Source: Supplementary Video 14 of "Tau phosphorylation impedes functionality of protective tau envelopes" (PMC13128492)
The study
The authors use purified proteins and cultured cells to test how phosphorylation of tau, a microtubule-associated protein, affects envelopes (cohesive layers of cooperatively bound tau on microtubules) and the action of the microtubule-severing enzyme katanin.

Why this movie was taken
It compares two kinds of microtubule in one cell-free chamber, imaged by TIRF microscopy at room temperature. Pig-brain microtubules fixed to the glass are either made with GMPCPP, a lattice on which earlier work found that tau does not form envelopes, or have a GDP lattice with GMPCPP caps. The two types are not labelled in the frames. Cyan is human tau made in insect cells and treated with phosphatase (dephospho-tau, 30 nM), chosen to give similar tau density on both types. Yellow is katanin–GFP (100 nM), added at time 0 with tau kept in solution. Microtubules are seen here through their tau signal. Single panel; printed clock from −00:40 to 01:10 min, 12 frames, about 10 s apart. Scale bar 2 µm.

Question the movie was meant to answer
What happens to each tau-covered microtubule after katanin is added, and does it depend on the type of microtubule?

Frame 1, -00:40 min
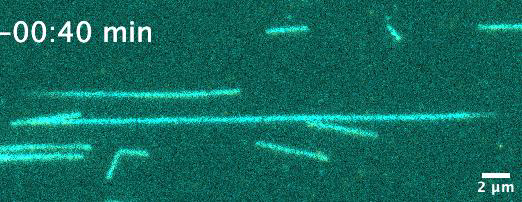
Microtubules are hollow polymers of tubulin, and here they are fixed to glass in a bath of dephosphorylated tau. Tau binds along the lattice and exchanges with the solution. On a GDP lattice, earlier work found that tau can bind cooperatively into a cohesive envelope, whereas on the GMPCPP lattice, which is held in a more expanded state, it binds without forming one (PMC13619133). Katanin is an AAA ATPase that assembles into hexamers on microtubules and pulls on tubulin tails until subunits come out and the filament breaks. Because tau density is matched on both lattices, adding katanin asks whether protection depends on how much tau is bound or on whether that tau is organised as an envelope.

Forty seconds before katanin, tau coats every visible microtubule, long and short, without obvious gaps, and the hazy background fits free tau in solution. Signal is strongest where filaments overlap, as expected from summed tau. Two long microtubules fade toward one end; these could be GMPCPP caps binding less tau, or ends lifting out of the TIRF field. Neither length nor tau brightness identifies the lattice. The faint katanin-channel signal cannot be katanin yet, but it is uneven: relative to tau it is two to three times stronger on most short filaments and on the longer part of the second long filament than on the longest filament's body and a stretch of a few micrometres in the second. Spillover from tau alone would not do this, so it may hint at lattice type, perhaps through a weak tubulin label.

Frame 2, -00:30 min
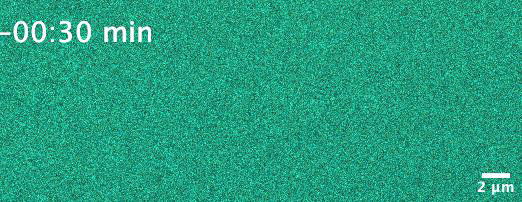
The microtubules probably have not changed, although tau signal from every one of them is lost at once and only a uniform, brighter haze remains. Even active severing would break filaments at scattered sites and at different times, not remove short and long ones together. Mass release of tau is also unlikely, since tau is still meant to be in solution and nothing is known to have been added that would compete it off both lattices.

The likelier cause is loss of focus or of TIRF illumination while the chamber was handled, so that fluorescence from free tau swamps the surface signal. The clock puts katanin 30 seconds away, yet the haze in the katanin channel also more than doubles, so katanin–GFP may already be entering with the solution exchange; out-of-focus light spilling over from tau could contribute. Because the microtubules are seen only through tau, this frame cannot show the state of the lattice or of any envelope. If the reading is right, the same filaments should reappear in their old positions when focus returns.

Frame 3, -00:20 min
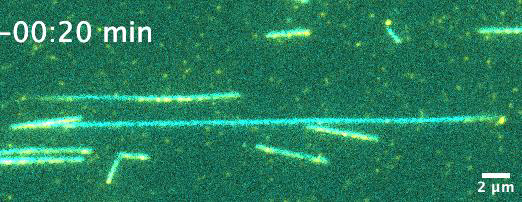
The microtubules are back in their old positions, so the loss of signal was optical, as suspected, and tau still coats them. Katanin–GFP is now clearly in the chamber and binding, 20 seconds before the clock's zero, with signal along filaments and in scattered spots on the glass. It therefore probably entered around the blank frame, in the solution exchange itself.

Katanin binding is uneven. Most short microtubules carry it in patches along their length, whereas the longest has little over most of its tau-rich body and more at its tau-poor end. That fits a GDP lattice whose envelope keeps katanin off, with an exposed GMPCPP cap, and short GMPCPP filaments whose tau does not exclude it. The other long filament is mixed, with katanin at its dim end and along its longer part, but little on the stretch between. These are the same parts that differed faintly in the katanin channel before katanin arrived, which suggests that katanin is following a pre-existing lattice difference, though the identities remain tentative. No clear cut is visible: katanin has bound, but severing is not yet evident.

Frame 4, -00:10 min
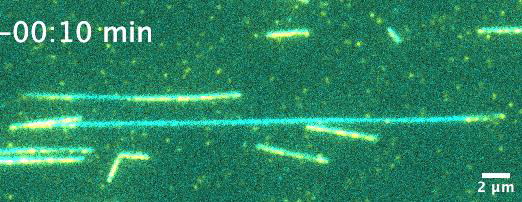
Katanin keeps accumulating on the filaments it had already bound, while the longest microtubule's tau-rich body still excludes it. Katanin signal has strengthened on most short microtubules, including the bent pair and the lower of two parallel filaments, yet tau remains on them, so tau bound at this density does not by itself stop katanin from landing. On the longest filament, katanin stays largely at the far end and where another microtubule crosses it, which fits an envelope over a GDP lattice with an exposed cap.

The other long filament carries katanin toward both ends, with a tau-rich stretch between them largely free of it, perhaps an envelope covering only part of the lattice. Its dim end now shows tau more clearly, so that fading was probably at least partly the end moving in the TIRF field.

No filament has visibly broken. Elsewhere, katanin accumulates before severing, as hexamers must assemble and remove enough tubulin to break the lattice.

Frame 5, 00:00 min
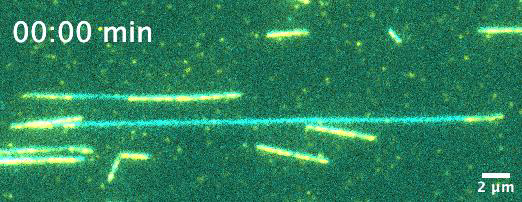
Katanin is filling in along the lattice it can reach, but its boundary with the protected stretches has barely moved. On the short, probably GMPCPP filaments, patchy katanin is becoming a nearly continuous coat, with tau still present. These microtubules therefore let katanin accumulate alongside tau, or partly in its place.

The longest microtubule now carries a more even katanin segment at its far end that stops abruptly where the tau-rich body begins. Katanin also lies at its opposite end, though the crossing filament obscures which lattice holds it. The other long filament shows katanin-coated flanks around a tau-covered middle of about 4 µm. Such sharp, stable borders fit a cohesive envelope between exposed caps better than a random scatter of bound tau. An envelope confined to part of a GDP lattice would look similar, but the long flank already differed from the middle in the faint signal before katanin, which favours two lattices joined end to end.

Tau on the longest body is as bright as before katanin, whereas on the second filament's long, katanin-coated flank it has fallen by about a quarter since −00:40, as if katanin were displacing some of it. Where katanin is excluded, tau holds better. No filament has clearly been cut.

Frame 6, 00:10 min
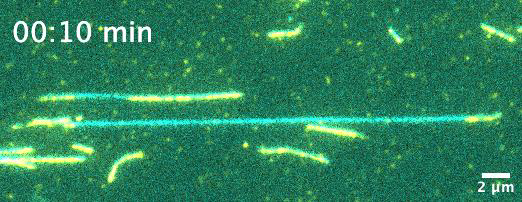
Katanin has moved from loading to severing, and the damage falls on lattice it had already coated. The upper of the two parallel short microtubules has broken, leaving a gap of nearly 3 µm and a tilted distal piece that still carries tau and katanin. The filament crossing the longest microtubule has also fragmented, and others have shortened, swung or bent. Bending probably reflects lattice weakened by tubulin removal, with cut or loosened segments no longer held straight by their attachments to the glass. Missing stretches could have been disassembled or drifted away after cutting.

The second long filament lost just over 1 µm from its katanin-coated outer end, yet the border with its tau-covered middle stayed put. The longest microtubule's tau-rich body remains straight and continuous, with little katanin. Tau was present on the severed filaments too, so this favours protection by envelope organisation over tau binding alone, although lattice identity is still inferred.

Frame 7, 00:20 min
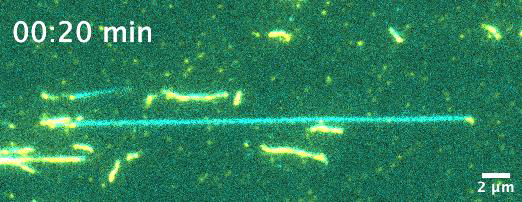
Katanin is now cutting through the lattice it coats, while tau-rich stretches of the same microtubules stay nearly free of it. The second long filament breaks at several places: its long katanin-coated flank comes apart into separate pieces, with a gap beside the tau-covered middle. That middle keeps its tau but swings away and fades toward its freed end, probably because it has lost an anchor and is lifting out of the TIRF field rather than being dismantled.

The longest microtubule loses nearly 2 µm of its katanin-coated far end, leaving a small katanin-bound remnant at the border. The tau-rich body behind it remains straight and continuous. Several short filaments also shorten, and the curved one splits near its bend, where the lattice may have been strained.

Protection therefore looks local, covering the lattice under the presumed envelope and not its flanks. The second filament's long flank, already distinct from the middle before katanin was added, is more likely a GMPCPP segment than envelope-free GDP lattice, although no lattice marker in the frames proves it.

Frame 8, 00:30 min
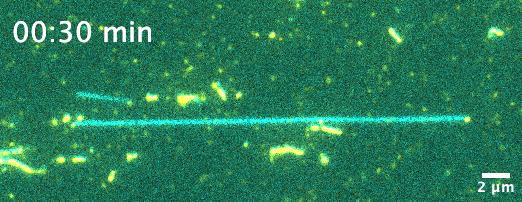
Katanin has now removed most of the lattice it coated, leaving two tau-rich segments as nearly all the long microtubule that survives. The second filament's long flank is reduced to short pieces and spots, and the katanin-bound stub of the short flank, on the other side of the middle, is gone. That middle segment, cut off on both sides, has swung round but is still about 4 µm long and fully tau-covered. Its faded end is visible again, so it had lifted from the surface and was not dismantled. Protection thus persists without intact flanks, as expected if it resides in the tau layer itself.

Around the longest microtubule's near end, the katanin-coated material has broken down to a few spots, exposing a sharp end to the tau-rich body, which remains straight at roughly 28 µm. Meanwhile, several short, tau-bearing microtubules break again or shrink to spots. Fragmentation yields more ends, which may speed their loss, though some pieces could simply have drifted away.

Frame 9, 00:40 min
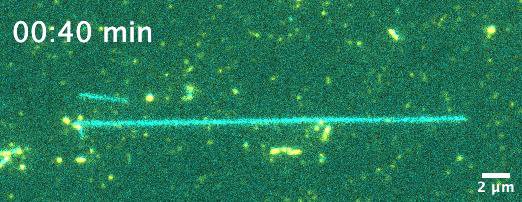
Katanin is finishing off the fragments it coats, and the two tau-rich segments are still largely spared. The pieces of the second filament's long flank shrink to a compact spot and a small tau-and-katanin remnant, and one angled piece disappears. Short microtubules elsewhere also shrink or vanish, although tau was present on them until the end. Katanin signal falls along with these pieces, as expected if it leaves when its lattice does, though some fragments may have detached whole.

At the longest microtubule's far end, the katanin-bound remnant is gone, but the tau-rich body stops almost exactly at the old border and remains about 28 µm long. Removing the last exposed lattice therefore did not open a path for rapid loss from that end. At its near end, a tau-covered tail nearly 1 µm long, almost free of katanin, now sticks out sideways beside the katanin spots. It could be a loosened piece of the crossing filament or of the microtubule's own end swinging on its last attachment.

The isolated middle segment now measures about 3.5 µm, and the katanin spot at the end facing the long flank is gone. That hints at slow trimming from its ends, where an envelope may be most vulnerable, but a slight lift from the surface could look the same.

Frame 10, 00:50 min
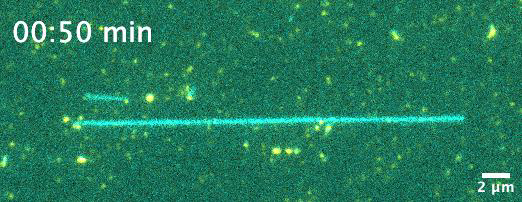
Katanin has nearly used up the unprotected lattice, and slow loss from the ends of the shorter tau-rich segment now looks more convincing. That isolated middle falls from about 3.5 to 3 µm, mostly at its outer end, continuing the decline from 4 µm, and a small katanin spot sits at its inner end. Katanin probably removes tubulin where the tau layer stops, although the outer end also dims and the segment swings slightly, so some lifting may contribute.

The longest microtubule stays unbroken at close to 28 µm. Its far end recedes by perhaps 0.2 µm, too little to call shortening yet, and katanin spots beside its near end do not spread along it.

In contrast, the short filament below it, continuous before, is now three katanin-bearing spots, and the cluster at the field's edge collapses to a remnant. Katanin thus breaks exposed lattice internally, whereas presumed envelopes seem vulnerable mainly at their ends.

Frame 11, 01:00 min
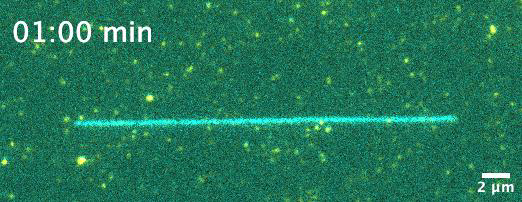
The last unprotected lattice is now almost gone, and the isolated tau-rich segment of the second microtubule disappears too. About 3 µm is lost in 10 seconds, much faster than its earlier trimming of 0.3 to 0.5 µm per frame, and katanin had not visibly spread along it beforehand. Since the segment was already swinging, it probably came off the glass whole, perhaps when katanin at its inner end cut the remaining anchor. Rapid breakdown of a short, weakened envelope remains possible.

The neighbouring tau-and-katanin remnant also vanishes, and the spots of the short filament below fade to traces. A few bright katanin spots persist where destroyed microtubules lay, with little or no tau, so they are probably katanin stuck to the glass or to tiny lattice remnants.

The longest microtubule remains straight, unbroken and tau-covered. Its far end recedes by about 0.5 µm, but its near end now seems to reach slightly further out, so it may have slid along its axis rather than shortened. Katanin spots had obscured that near end, which leaves slow trimming open.

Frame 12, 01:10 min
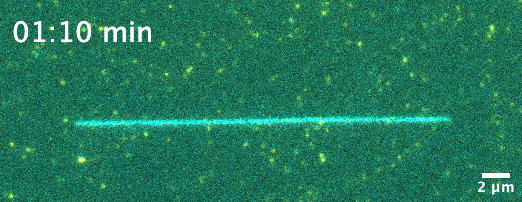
The presumed envelope still protects the longest microtubule from internal cutting, while its far end slowly shortens. That end recedes by nearly another 0.5 µm, leaving about 27 µm. The near end does not advance to match and may even recede slightly, so sliding now looks less likely than trimming. Katanin could be removing tubulin where the tau layer stops, or the uncapped GDP lattice could be losing subunits by itself. No clear katanin signal marks the receding tip, and its pace, about 3 µm per minute, is far above the 0.13 µm per minute of katanin-driven end loss on taxol-stabilised microtubules (PMC6618852), so spontaneous loss probably contributes.

A few katanin spots overlap the body without spreading or opening a gap. Elsewhere, two of the bright katanin spots left by destroyed filaments disappear, probably released from the glass.

By 70 seconds, every other tau-bearing filament has gone, leaving only scattered katanin spots, one or two with perhaps a trace of tau. Tau presence alone therefore did not protect them, which fits protection by envelope organisation, although one surviving filament and lattices without a clear marker leave the link to lattice type inferred.

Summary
Dephosphorylated tau coats every microtubule before katanin acts (−00:40). Katanin hexamers pull tubulin out of the lattice until it breaks, so they must first reach and bind it. The −00:30 frame loses all tau signal, but the filaments return unchanged, so that was optical. Katanin is already visible at −00:20, before the printed zero, and probably entered around the blank frame. By 00:00 it coats most short microtubules and the flanks of two long ones, while tau-rich stretches of about 28 and 4 µm exclude it. Tau on the second filament's long, katanin-coated flank falls by about a quarter, while the longest body keeps its tau.

Severing is clear from 00:10 and falls on katanin-coated lattice, although tau is bound there too. Fragments bend, break again and disappear over the next 50 seconds. The 4 µm stretch outlasts its flanks, shrinks to about 3 µm and is gone at 01:00, severed, disassembled or detached. By 01:10 only the longest tau-rich body remains, unbroken at about 27 µm. Katanin exclusion probably reflects a cohesive envelope, which these frames cannot identify directly.

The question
The movie answers this largely, but not completely. The fates are clear: katanin coats and destroys most tau-covered microtubules within about a minute, whereas one long tau-rich body excludes katanin and survives uncut, and a second stretch is spared until about 00:50. The −00:10 frame shows selective binding, 00:20 selective cutting, 00:40 the spared segments and 01:10 the lone survivor.

Dependence on lattice type is inferred. Protected middles with vulnerable ends fit GDP lattice between GMPCPP caps, and fully coated short filaments fit GMPCPP. A faint signal in the katanin channel before katanin was added supports this: relative to tau, it is two to three times stronger on most short filaments and on the second filament's long flank, later destroyed, than on the protected stretches. The companion movie with phosphorylated tau shows the same difference. Its source is unknown, perhaps a weak tubulin label, and there are only two protected stretches, so the movie supports envelope organisation over tau presence alone without proving it.

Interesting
The survivor's far end stays at the old katanin border until about 00:40, then recedes roughly 1 µm, nearly all in the last 20 seconds (about 3 µm per minute). Dynamic microtubules shrink at about 7 µm per minute in other work even with tau (PMC9589210), so envelopes may slow depolymerisation as well as block severing. In the companion movie with dephosphorylated tau on a taxol-stabilised microtubule, one end loses only about 1.3 µm in over nine minutes, so the faster loss here may come from the unstable GDP lattice and not from katanin. Confidence is moderate, from one end at different conditions; tracking uncapped, envelope-covered ends with and without katanin, with polarity marked, would test it.

The second long filament's tau-rich stretch covers only 4 of about 16 µm. The faint pre-katanin signal steps up close to where katanin's border with the long flank later forms, although tau is similar on both sides. That suggests the envelope ends at a junction between two lattices, with a long GMPCPP flank, rather than part-way along GDP lattice. Confidence is moderate for this border and low for the other, where tau fades; differently labelled caps would decide.

Several fragments bend or curl before disappearing (00:10 to 00:20), whereas the protected body stays straight. Katanin may soften the lattice before cutting through, or partial cuts may simply free segments from their anchors. Bending is clearly visible, but its cause is uncertain. Faster imaging with labelled tubulin, comparing ATP with a hydrolysis-deficient katanin, would separate these.

